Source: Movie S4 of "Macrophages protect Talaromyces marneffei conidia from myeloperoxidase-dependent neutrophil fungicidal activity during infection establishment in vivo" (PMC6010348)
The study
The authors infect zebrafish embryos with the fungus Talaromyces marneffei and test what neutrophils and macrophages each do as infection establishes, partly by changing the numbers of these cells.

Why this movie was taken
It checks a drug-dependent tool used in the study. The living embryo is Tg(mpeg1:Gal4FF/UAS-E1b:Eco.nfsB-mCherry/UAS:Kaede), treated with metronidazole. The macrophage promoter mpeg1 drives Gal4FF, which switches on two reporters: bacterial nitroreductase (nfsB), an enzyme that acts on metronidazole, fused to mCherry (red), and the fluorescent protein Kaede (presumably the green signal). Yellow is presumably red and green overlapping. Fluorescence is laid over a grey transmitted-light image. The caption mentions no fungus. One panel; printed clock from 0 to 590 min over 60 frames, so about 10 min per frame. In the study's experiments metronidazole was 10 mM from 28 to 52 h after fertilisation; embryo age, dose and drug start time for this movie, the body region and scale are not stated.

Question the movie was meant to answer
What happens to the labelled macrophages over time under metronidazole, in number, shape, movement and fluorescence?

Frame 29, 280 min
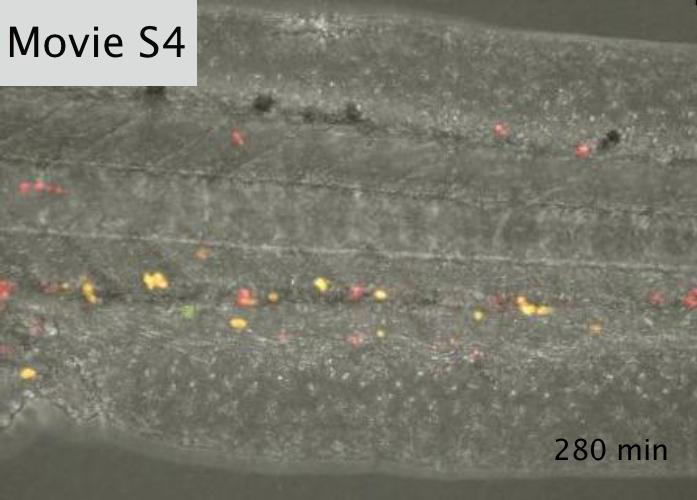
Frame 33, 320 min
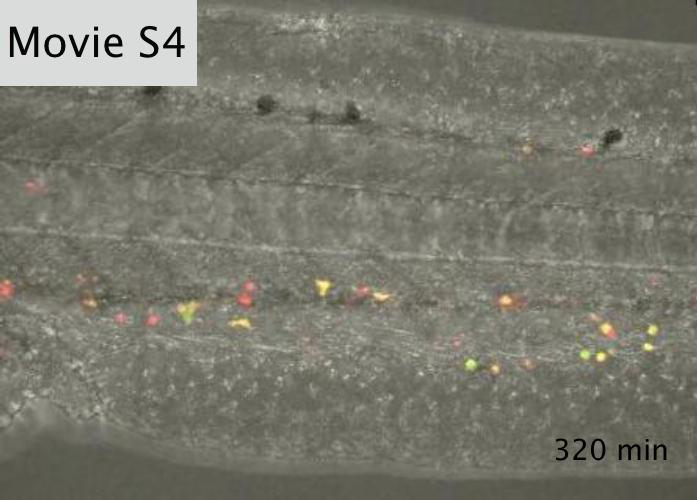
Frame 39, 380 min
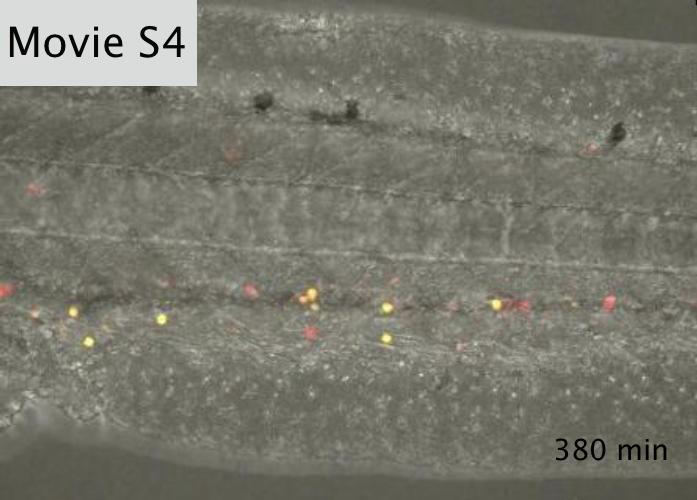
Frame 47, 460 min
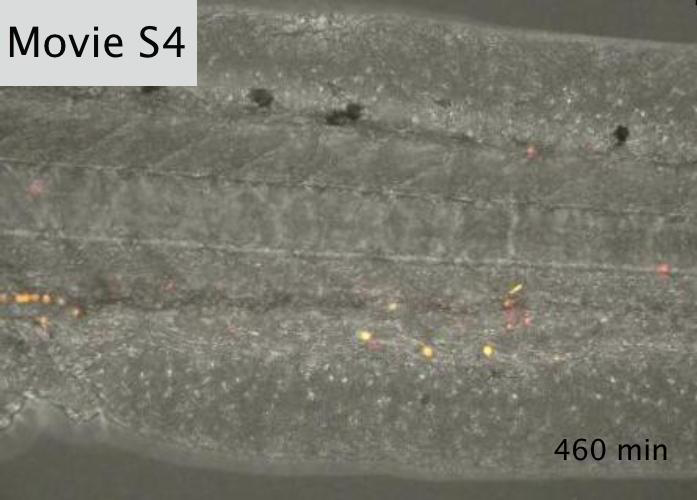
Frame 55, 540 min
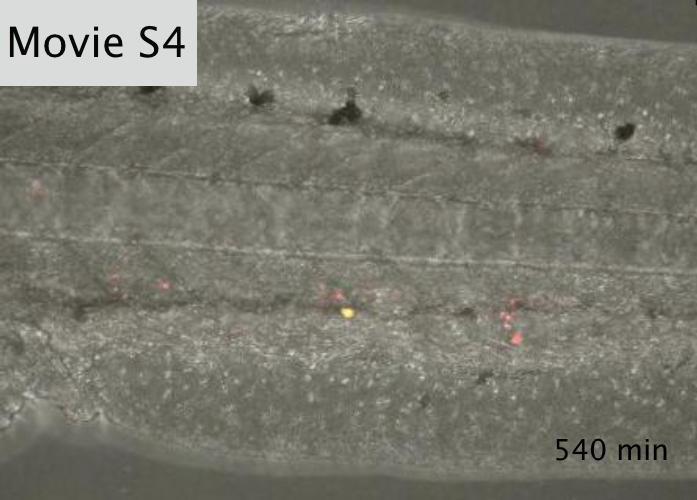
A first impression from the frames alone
Round labelled bodies arrive in a wave and jump, suggesting detached dying macrophages circulate. Frames: from about 280 to 300 min smooth round bodies appear in places no cell had occupied, including three over or beside the ventral notochord at 300 min and a cluster at the tailward edge. At 320 min several lie in the ventral tissue, some richer in Kaede than most residents. Sets change from frame to frame through 380 to 400 min, then thin out to isolated bodies such as one over the notochord at 520 min. Inference: dying cells round up, lose adhesion and enter the blood, so local loss combines death with export. Their differing reporter balance suggests some come from outside the field. Occasional single bodies at 110 and 210 min mean a few labelled cells may circulate normally.

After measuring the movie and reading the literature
Rounded labelled macrophages may enter the bloodstream
About five hours into a film of one zebrafish embryo whose macrophages were being killed with a drug, round macrophage-sized glowing bodies began to appear for a single frame at a time, mostly along the tail vein region, as if they were loose and carried by the blood, although no vessel marker, death marker or untreated embryo was filmed.

Macrophages carrying nitroreductase should die under metronidazole, and the labelled population in this one embryo collapses. Do some leave by the blood? The direct tests (vessel reporter, death marker, fast imaging, untreated siblings) are missing, so that part remains inference.

The observation holds. There are 62 bodies seen in a single frame within frames 29-47, against 23 in frames 2-28. Just before 280 min they ran at 0.33 per frame, then 3.6. The step survives a brightness threshold, crowding correction and four search radii, although after crowding correction it is only two-fold above the first two hours. At least two round ones occur in 11 of 18 wave frames and 2 of 28 earlier frames. Early one-frame objects were elongated like crawlers; wave bodies are mostly round and cell-sized. One correction: of the three bodies by the notochord at 300 min, one was present in nearby frames.

Are they carried by blood? About 75%. Thirty-seven of 62 lie in the ventral vein band against 22 of 60 persistent sites (p=0.012). They do not move in steps: 34 of 51 round bodies have a possible partner within 60 px in an adjacent frame, no more than chance gives (34-44), whereas the same test detects early crawlers (259 of 324 within 20 px, chance 174). The grey image decorrelates in two vessel-like bands, which suggests continuing flow. A dotted row at 460 min and streaks in three frames look like motion during acquisition, by eye. Against this, the pre-wave flow map does not place the bodies in lumens: the single-pixel test is weak (p=0.09), and with 5 px tolerance there is no difference (63% against 67%).

Are they dying, detached macrophages? About 60%, inferred. Residents round up and vanish at the same time, but no body was followed from attached to carried, and live circulating macrophages are not excluded. The reader's colour argument for outside origin fails: wave and persistent bodies have similar mixes. How much loss is export could not be measured. Repeated images of one moving body may inflate counts.

The source paper uses the movie only for ablation efficiency. The nearest paper opened, PMC7447064, shows phagocytes of the same lines carrying yeast in blood and, separately, ablation, but in the passages read no circulating ablated cells. Searches were limited. What is left as new is the timed shower in one uncontrolled embryo; fast imaging with vessel and annexin markers beside untreated siblings would decide it.

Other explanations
1. Live crawling macrophages, or live mobilised ones in blood (about 25% together). For: 33 of 51 round bodies have some unmatched partner within 60 px, so crawling cannot be excluded one by one; early corrected background is 2.9 per frame. Against crawling: those partners are at chance level while early crawlers are detected, and early one-frame objects are elongated. Live circulating macrophages are not excluded by anything here.
2. One moving body drawn several times in one projection (likely contributes; it implies motion, so it inflates counts but does not replace the finding). Nearest same-frame bodies match in colour more than chance overall (0.235 against 0.300, p=0.03), borderline within frames (p=0.08).
3. Remnants moved by unlabelled phagocytes (about 5-10%): untested; streaks speak against.
4. Drift, focus or crowding artefact (<5%): aligned, crowding-corrected and radius-tested.
5. Bodies from outside the field because of colour: not supported. Of 62 wave bodies 21 red-only, 33 mixed, 8 green-rich; of 209 persistent detections 77, 118, 14. Red may be lost first in dying cells (beta-cell legend in a review). Origin is simply unknown.

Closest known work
Nearest: PMC7447064 (opened at passages). Same: mpeg1:GAL4/UAS:nfsB-mCherry and UAS:Kaede larvae; phagocytes reported carrying yeast within the bloodstream; near-complete ablation by metronidazole. Differs: carriers are live and infected, and ablation is reported as loss, with no circulating ablated cells in the passages read. Left as new: a timed shower of rounded labelled bodies during ablation.
PMC13241088 (opened at passages): nitroreductase ablation induces apoptosis across tissues; nothing on export in the passages read.
PMC11063059 (opened at passages): transplanted human cells circulate and fragment; not ablated host macrophages.
PMC7237208 (opened at passages): macrophage development; nothing on this.
PMC6328554 (search listing only): apoptosis-type liver ablation recruits macrophages.

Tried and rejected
- Flow-map colocalisation: weak on single pixels with the pre-wave map (p=0.09) and absent with 5 px tolerance (63% against 67%). The map made during the wave gave 53% against 32%, but may be biased by the wave itself.
- Vein-band p=3e-6: repeated detections inflate it; replaced by p=0.012. The band was drawn after seeing the flow map.
- Earlier jump claim (67% with no same-colour one-frame partner within 100 px): too strict; any unmatched partner leaves only 5 of 51 without one. Replaced by the chance-controlled test.
- Automated streak detector: three hits, all before frame 20, missing the visible streaks; uninformative.
- Frame 47 row profile: two peaks only, so the dots are a visual reading.
- Track-end brightness: abrupt ends are as common before the wave (7 of 8 yellow in frames 1-12), so export could not be measured.
- Colour as outside origin: rejected.
- Grey-channel maps after frame 45: decorrelation is general, not used.

